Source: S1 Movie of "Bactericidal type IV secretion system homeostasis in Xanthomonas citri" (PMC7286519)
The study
The authors examine how the plant pathogen Xanthomonas citri regulates its type IV secretion system, an envelope-spanning machine that transfers effector proteins into neighbouring Gram-negative bacteria, and how this relates to nutrient supply and competition with other bacteria.

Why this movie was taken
It shows a mixed culture of X. citri and E. coli on a thin agarose pad with few casamino acids (AB medium + 0.2% sucrose + 0.01% casamino acids). A companion movie uses 0.2% casamino acids. The X. citri strain is not named for this movie; it appears to have a functional secretion system. The image is a single greyscale panel that looks like phase contrast (cells dark), with no fluorescent marker shown. The caption calls X. citri the smaller cells; nothing else labels the species. White arrows mark regions where the two species come into contact. The printed clock runs from 24 to 38 hours on the pad (the caption says filming starts after 25 hours, because growth is slow); 86 frames, roughly 10 min apart if evenly spaced. Scale bar 5 µm.

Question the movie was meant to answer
What happens to cells of each species, at and away from places where they meet, when casamino acids are scarce?

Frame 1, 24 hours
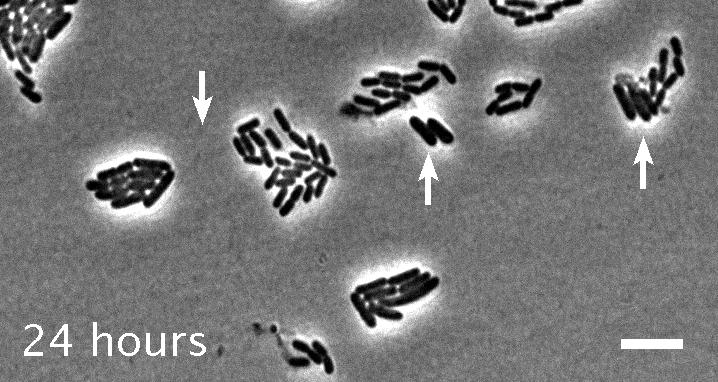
Two Gram-negative bacteria share a thin agarose pad, each founder cell growing into a single-layer microcolony. X. citri carries a type IV secretion system spanning its envelope. In other work on this species, E. coli was killed in a T4SS-dependent way, and one effector cuts peptidoglycan; its immunity protein mainly guards the producer against its own toxin, while sister cells resist each other even without the matching immunity proteins (PMC10933484). Killing should therefore need direct contact, and a lysed victim should lose its dense cytoplasm and turn pale in phase contrast. The experiment asks whether X. citri still kills when casamino acids are scarce, and how both species grow at and away from contacts.

After 24 hours the colonies are still small, as expected on such lean medium. Going by size, the thicker rods in compact rafts are probably E. coli, and the slimmer rods in looser groups X. citri; cell length changes through the division cycle, so single cells are less certain. At the left arrow a gap still separates the two species, making it a contact yet to form. The central pair of thick cells lies just beside an X. citri group, and the thick cells at the right arrow already touch slim ones. Pale, grainy remains there suggest that some cells have already lysed, but neither their species nor the cause can be read from one frame. Most cells are dark and intact.

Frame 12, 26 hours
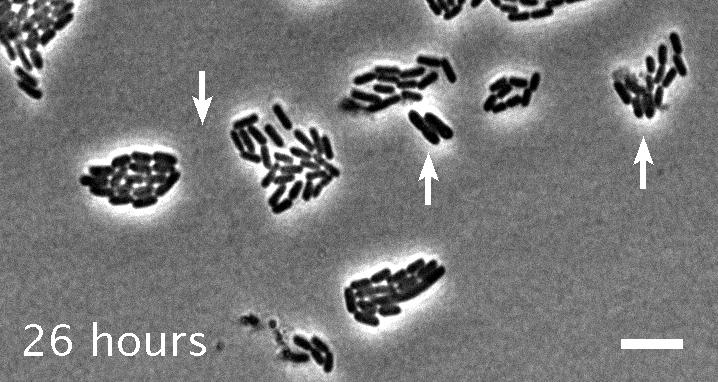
Away from contact, the probable E. coli keep dividing on the lean pad. In the two isolated rafts, long rods have split into more numerous, shorter ones, and the rafts have spread only modestly. Division is therefore outpacing elongation for now, perhaps because scarce amino acids are slowing growth. Cell length now separates the species even less well, so identity rests on thickness and packing. The slim X. citri also grow slowly, with a few divisions in their loose groups.

At the right-hand contact, at least one thick rod touching slim cells turns from dark to pale and grainy at around 25 hours, while its slim neighbours stay dark. This looks like lysis, with cytoplasm leaking through a broken envelope, and fits T4SS effectors attacking the cell wall, though the movie shows no effector transfer. The central thick pair remains intact beside X. citri, so closeness alone has not killed it yet. The left gap has narrowed slightly but is still open.

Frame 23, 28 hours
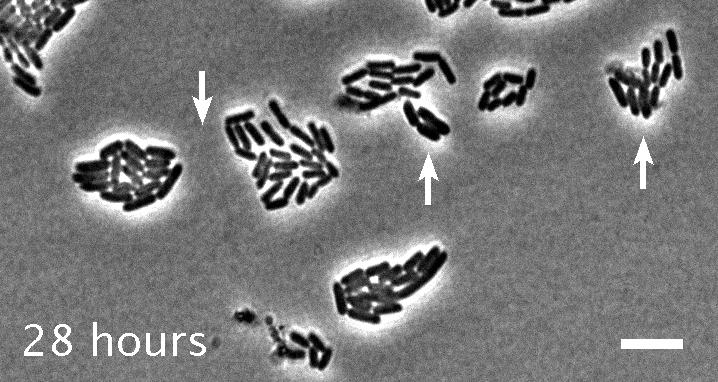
Probable E. coli are growing into contact with X. citri at the central arrow. The thick pair has become at least three cells, so one rod has divided, and growth has pushed a daughter up against the slim cells above, closing most or all of the gap. All these cells stay dark, so any T4SS attack here has not yet caused visible lysis; effectors could take time to breach the wall, or the membranes may not yet touch closely enough.

In the isolated rafts, elongation has caught up after the earlier round of division: rods lengthen with few new septa. As they push on one another in a single layer, neighbours slide and turn, rounding the left raft and opening gaps inside both rafts. X. citri groups enlarge less, and the left gap narrows but stays open. At the right contact the pale remains persist without clear new lysis, so killing there is sporadic on this timescale.

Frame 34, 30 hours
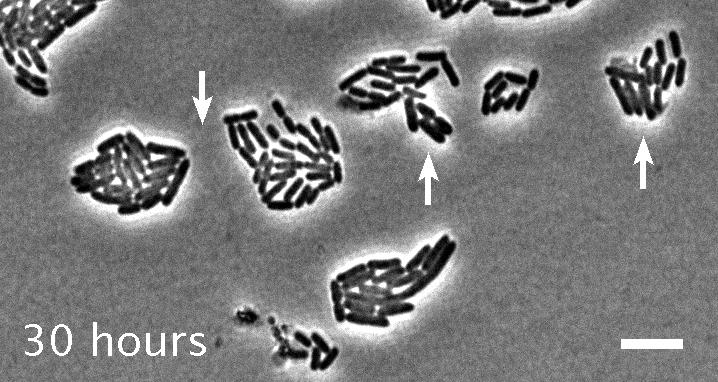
Growth on the lean pad continues, mostly by elongation, and it keeps bringing the two species together. In the two isolated probable E. coli rafts, rods lengthen and press side by side, with an occasional division, such as the end rod of the lower raft, which now appears split in two. Interior rods look greyer, but they keep their outlines and the rafts keep expanding, so this is probably phase contrast weakening among packed cells, not lysis. The slim X. citri group near the left arrow expands less, and E. coli growth does most of the narrowing of that gap, still nearly 4 µm wide.

At the central arrow the thick cells lengthen, at least one apparently divides, and they splay apart against the slim X. citri. All stay dark, so about two hours at close range has brought no visible lysis. At the right contact, some crowded rods look paler by 30 hours; this could be early envelope damage or crowding, and no rod has clearly emptied.

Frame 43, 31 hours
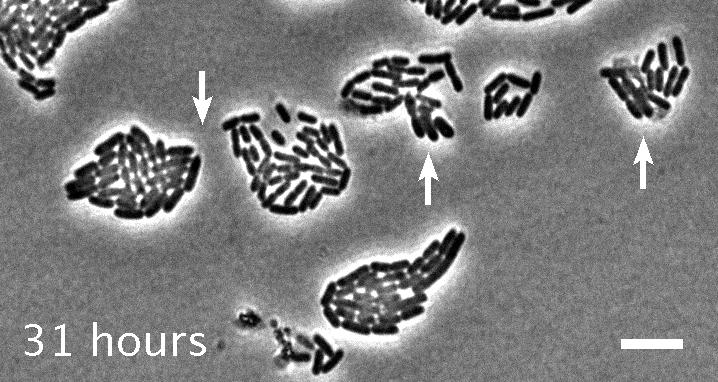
Killing at the species contacts becomes clear near 31 hours. At the central arrow, the thick daughter lying against the slim cells loses its dark body between two frames about 10 minutes apart, leaving a pale, lobed remnant; its siblings stay dark and the rod beside it swings into the freed space. Within the next half hour, at the right contact, the thick rod nearest the slim cells also vanishes in one step, leaving grainy material, and the inner part of the uppermost thick rod turns pale. The slim cells alongside stay dark, and one turns into the space. Sudden loss after hours of closeness fits a wall weakened by T4SS effectors until turgor breaks it, though no transfer is seen.

In the small group of rods beside the old debris, one rod fades and later looks swollen. It lies near slim rods but not yet near the lower raft, so its species and the cause of its death are uncertain.

Away from contact, the probable E. coli enter another near-synchronous round of division. Long rods in both rafts split, with bright notches at many new cell ends, as siblings that share cell-cycle timing partition the mass built earlier. Greyer interior rods also divide and keep their outlines, supporting crowding rather than death. The left raft still lies about 2.8 µm from X. citri, which stay intact and grow modestly.

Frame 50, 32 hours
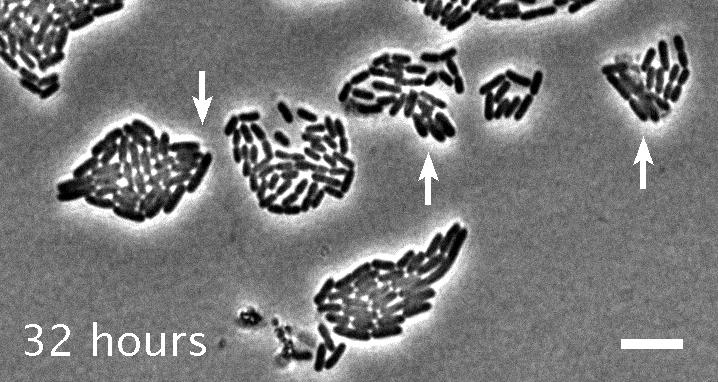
The lower probable E. coli raft grows into contact with the few slim, loosely packed rods beside the old debris, and the touched rod is lost almost at once. A raft-edge rod meets the tip of a slim rod, looks slightly greyer, and is gone by the next frame about 10 minutes later, leaving a gap; the slim rods stay dark. Those rods are probably X. citri, judging by their packing and by this loss, so a T4SS may have acted quickly here.

Away from the touching rods, the probable E. coli have moved from division back to elongation. Rods in both rafts lengthen, slide past one another and close internal gaps, and most interior rods keep their outlines while greying, as expected from crowding. The left raft's nearest rods come to within roughly 2 µm of X. citri, still out of reach.

X. citri is growing too: several slim rods in the group beside the left arrow pinch at mid-cell, suggesting that septation is under way despite scarce amino acids.

At the central arrow, the middle thick rod divides, so the grey cell lying over its lysed sibling's place is probably a living daughter, dimmed by crowding or debris. At the right contact the thick rods stay crowded and grey beside dark slim neighbours, with no fresh burst.

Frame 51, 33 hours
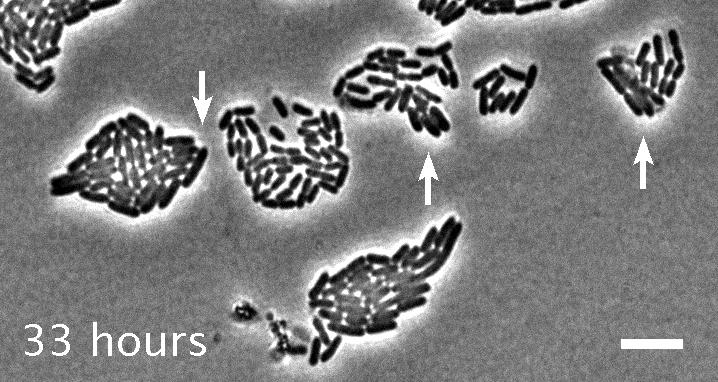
The system changes little in this step of about 10 minutes. Both species keep their dense cytoplasm and show at most slight elongation, with no clear new division. The left probable E. coli raft lengthens marginally, and its gap to X. citri is still about 1.7 µm, so these cells are not touching. That leaves them out of reach of a contact-dependent T4SS, and the rods facing the gap remain dark and intact. So short a pause says nothing about nutrients running out.

At the lower contact, the place of the lost raft rod stays empty, confirming real lysis; the next raft rods behind it are dark and the slim rods are unharmed. At the central arrow, the remaining thick rods keep their shape beside the slim cells. At the right contact, the thick rods stay grey but outlined beside dark X. citri, with no new burst. If T4SS effectors are weakening their walls, the damage does not progress visibly here. In the lower raft, the grey interior rods also persist, again favouring crowding over lysis.

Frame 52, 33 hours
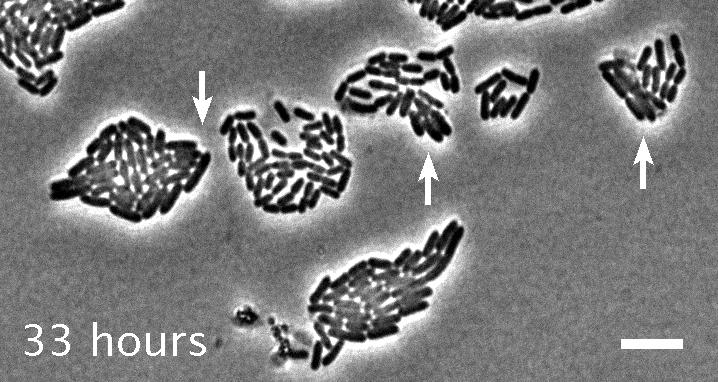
Both species are alive and growing slowly, with no clear new lysis and only small changes. In the left probable E. coli raft, rods lengthen slightly, but most of the shift is shared by all the colonies and so is not growth. The gap to X. citri is now about 1.5 µm, so a T4SS that needs touching membranes still cannot reach across, and the rods facing it remain dark.

In the lower raft, rods keep their outlines and slide slightly along one another, consistent with slow elongation rather than a new round of division. Its edge meets the slim rods beside the debris again, so fresh rods come within their reach, still dark. At the central arrow, the thick rods left after the earlier loss stay dark at their free ends beside the slim cells, so neighbours of a victim can survive at least an hour and a half at close range. At the right contact, the paler thick rods persist beside intact X. citri. Effector damage there may be stalled or slow, but crowding could also explain the grey.

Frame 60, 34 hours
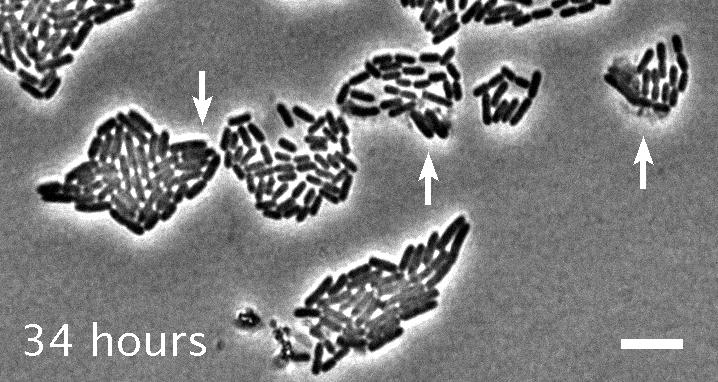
Killing accelerates wherever the species meet. At the central arrow, several thick, probable E. coli rods beside slim X. citri lose their dark bodies within two successive steps around the turn of the hour, leaving faint grainy remains; two dark siblings are left. At the right contact thick rods also go suddenly: part of the group collapses at about 33 and a half hours, another rod fades to grey next to it, and the lowest rod vanishes between two frames near the end. At the lower contact, raft rods touching the slim group beside the debris are lost as well. Slim neighbours stay dark in all three places. This pattern fits T4SS effectors weakening the victim's wall until turgor bursts it. A long wait followed by sudden collapse could mean that damage accumulates or that firing is rare, though transfer itself is unseen.

Away from contact, E. coli rods keep elongating and interior rods remain outlined, arguing against general starvation lysis. The left raft's leading edge rod divides as growth closes its gap to X. citri to half a micrometre or less; both daughters are still dark.

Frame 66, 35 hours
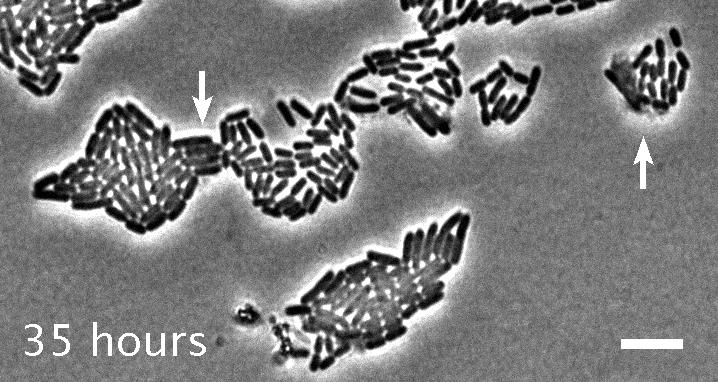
The left contact kills almost as soon as it forms. The probable E. coli daughter at the raft's leading tip reaches X. citri and is gone one frame later, leaving a pale patch. Its sister, further along the edge and not visibly touching X. citri, turns grey in the next step and is lost soon after. The two had only just separated, so damage may have been inherited from their mother, although an unseen contact is possible. Their loss uncovers the rods behind, which now press their ends on the slim cells as a parallel stack. These are within reach of a contact-dependent T4SS, yet every rod in the stack is still dark after most of an hour, so survival time varies widely between neighbours.

At the central contact, the two surviving thick rods lengthen beside the remains of their siblings. Their inner ends, nearest X. citri, look greyer than their free ends, possibly from early damage or overlap with debris, but none bursts. At the lower contact another raft-edge rod is lost, exposing the row behind. At the right contact, grey remains persist, while the outermost thick rod stays dark and lengthens beside intact slim neighbours.

Away from contact, E. coli rods keep elongating, and those at the raft tips splay apart without lysing.

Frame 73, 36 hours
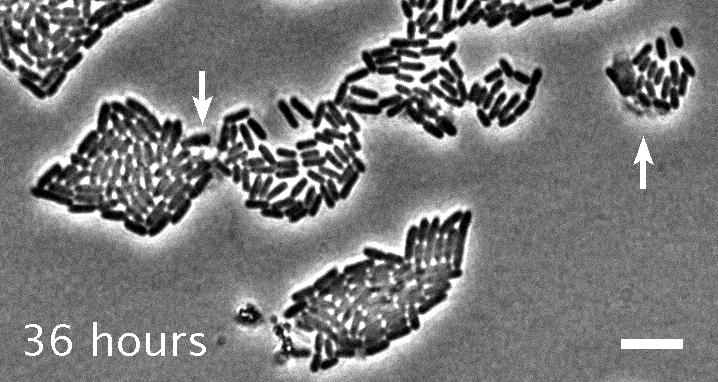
Killing at the left contact moves on to the second row. Probable E. coli rods in the bridging stack vanish one after another: a middle rod goes first, more than an hour after the contact formed, the lower ones follow over about 40 minutes, and the top rod finally loses the half nearest X. citri, leaving a short dark remnant. That remnant may be a surviving daughter of a divided rod whose sibling burst. Loss of whole dark bodies within a frame or two suggests sudden lysis, as expected when turgor breaks a weakened wall, while the slim X. citri facing them stay dark. This fits T4SS killing on lean medium, though transfer remains unseen.

Just behind the lost stack, E. coli rods remain outlined, and others bring the raft's edge back toward X. citri, exposing new potential victims. In both rafts many rods are shorter with new notches, so division has resumed. It has at the central contact too: the two surviving thick rods each pinch in the middle and separate into daughters, so they are growing beside X. citri and the debris of their siblings. At the right contact, the outermost thick rod also appears to have divided; the lower daughter, which touches slim cells, bursts at the end of the interval and leaves a thin shell, while the upper one stays dark.

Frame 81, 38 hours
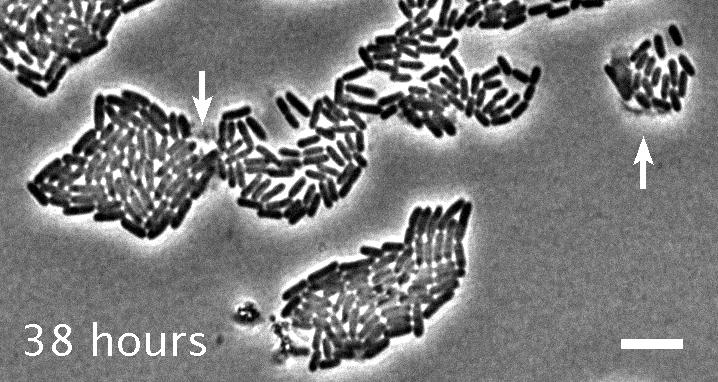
The last rod of the bridging stack now lyses, so the short remnant left at the left contact survived only briefly. It turns from dark to grey in a single step of about 10 minutes, as its siblings did, and the grey smudge then thins over the next hour to faint grainy residue, while the X. citri cells opposite stay dark. The quick first step is the lysis; the slow fade is probably spilled contents and wall fragments dispersing. A probable E. coli corner just below still touches X. citri with its rods dark, so killing remains patchy, cell by cell, as expected if each victim must accumulate enough effector damage.

At the central contact, the thick daughters persist with dark outer ends, but slim cells pack more tightly around them, so X. citri may be growing into the space freed by lysis. At the right contact one thick rod is still dark beside grey remains and the empty shell of its neighbour, among intact slim cells.

Away from contact, E. coli keep elongating and dividing: the lower raft's fan of rods lengthens and its outer rods gain new notches. Even at that raft's contact beside the debris no further loss is clear. Scarce nutrients alone are therefore not killing them.

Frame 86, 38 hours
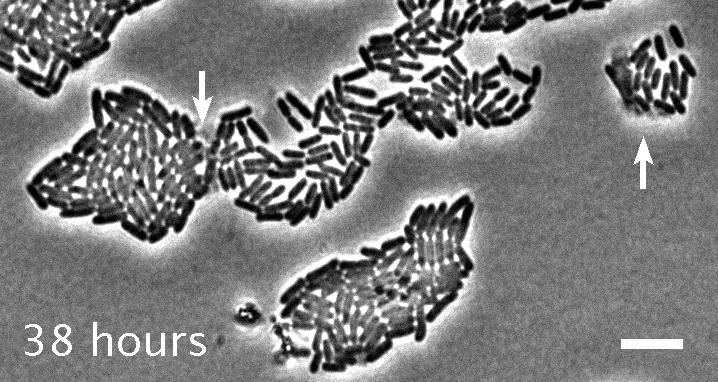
Killing moves on to the raft corner, the next probable E. coli rods touching X. citri. The corner is intact at first, then at least one of its dark rods disappears between consecutive frames, leaving a pale gap. The speed suggests wall failure and bursting, as in the earlier stack, and the X. citri opposite stay dark. The surviving rods then shift: one swings steeply along the raft's edge, and slim cells point into the freed space, so the species are soon pressed together again. Each lysis thus exposes another row to attack, though effector transfer remains unseen.

Short, dark, round profiles near this corner are probably rods tilted on end, though damaged cells are possible. Similar dark spots deep inside the lower raft, well away from its contact with slim rods, favour crowding pushing rods out of plane. That raft still grows slightly with no clear lysis in this interval. At the right contact the last dark thick rod remains, its lower end blurring into the grainy remains at the end, and the thick daughters at the central contact are still dark. Through the end of the movie, clear killing of E. coli stays at or close to species contacts, so scarce casamino acids have not prevented it, but some rods outlast hours beside X. citri.

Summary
Two species grow from founder cells into single-layer colonies on a lean pad until growth presses them together. In other work, X. citri killed E. coli through its T4SS, and one of its effectors cuts peptidoglycan; immunity proteins mainly guard the producer against its own toxins (PMC10933484). From 24 to 33 hours both species elongate and divide slowly. The thicker rods, probably E. coli, form tight rafts that expand two- to threefold, while looser groups of slim X. citri grow about one and a half times. Single thick rods burst at the right contact near 25 hours and at the central and right contacts near 31 hours. A lower-raft rod is lost near 33 hours, as soon as it meets slim rods beside old debris. Around 34 hours several thick rods collapse at the central, right and lower contacts. The left raft then reaches X. citri: its leading rod is lost within a frame or two, the stack behind it between about 35 and 37 hours, and a corner rod near 38 hours. X. citri facing these losses stay dark, and their neighbouring groups merge. Weakened walls giving way under turgor would explain the sudden losses, though effector transfer is never visible.

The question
The movie answers partly. Lysis at contacts is clear at all three arrows and at an unmarked contact on the lower raft, usually as loss of a dark body between frames about 10 minutes apart. Away from contact, probable E. coli keep growing and dividing through 38 hours, so starvation alone does not explain the deaths. Nor is every touching rod killed: thick rods at the central contact divide and survive to the end, and one persists at the right. X. citri also multiplies slowly, with no clear lysis where it faces E. coli; one rod of uncertain species fades beside the debris before the raft arrives. The companion movie, with 0.2% casamino acids, also shows thick rods emptying where they touch slim cells, so killing is visible in both media. Neither movie proves that the T4SS is responsible, because there is no secretion mutant or effector label, and species are inferred from size. Rates in the two media cannot be compared fairly from so few contacts.

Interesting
1. Survival in contact varies widely: leading rods of the left and lower rafts are lost within about 10 to 20 minutes of touching, the stack behind lasts an hour or more, and central rods last hours. With the related S. maltophilia T4SS, about half of touching E. coli lysed in 100 minutes (PMC6759196). Firing may be rare and random, or need tight membrane contact. The spread is clear; its cause is not. Membrane labels with a permeability dye, and effector-deletion strains, would time contact against leakage.

2. At the left contact a rod divides just before touching; one daughter bursts on contact and the sister, not visibly touching, follows within about 20 minutes. Effectors delivered to the mother could be shared by both daughters. This is a single case and a guess. Tracking many sister pairs with labelled effectors would test it.

3. X. citri daughters keep open spaces between them, whereas probable E. coli pack tightly. Surface polysaccharide or weak cell adhesion could explain this, and might affect how many rivals X. citri touches. The packing difference is clear; the explanation is a guess. Polysaccharide mutants and matrix stains would test it.

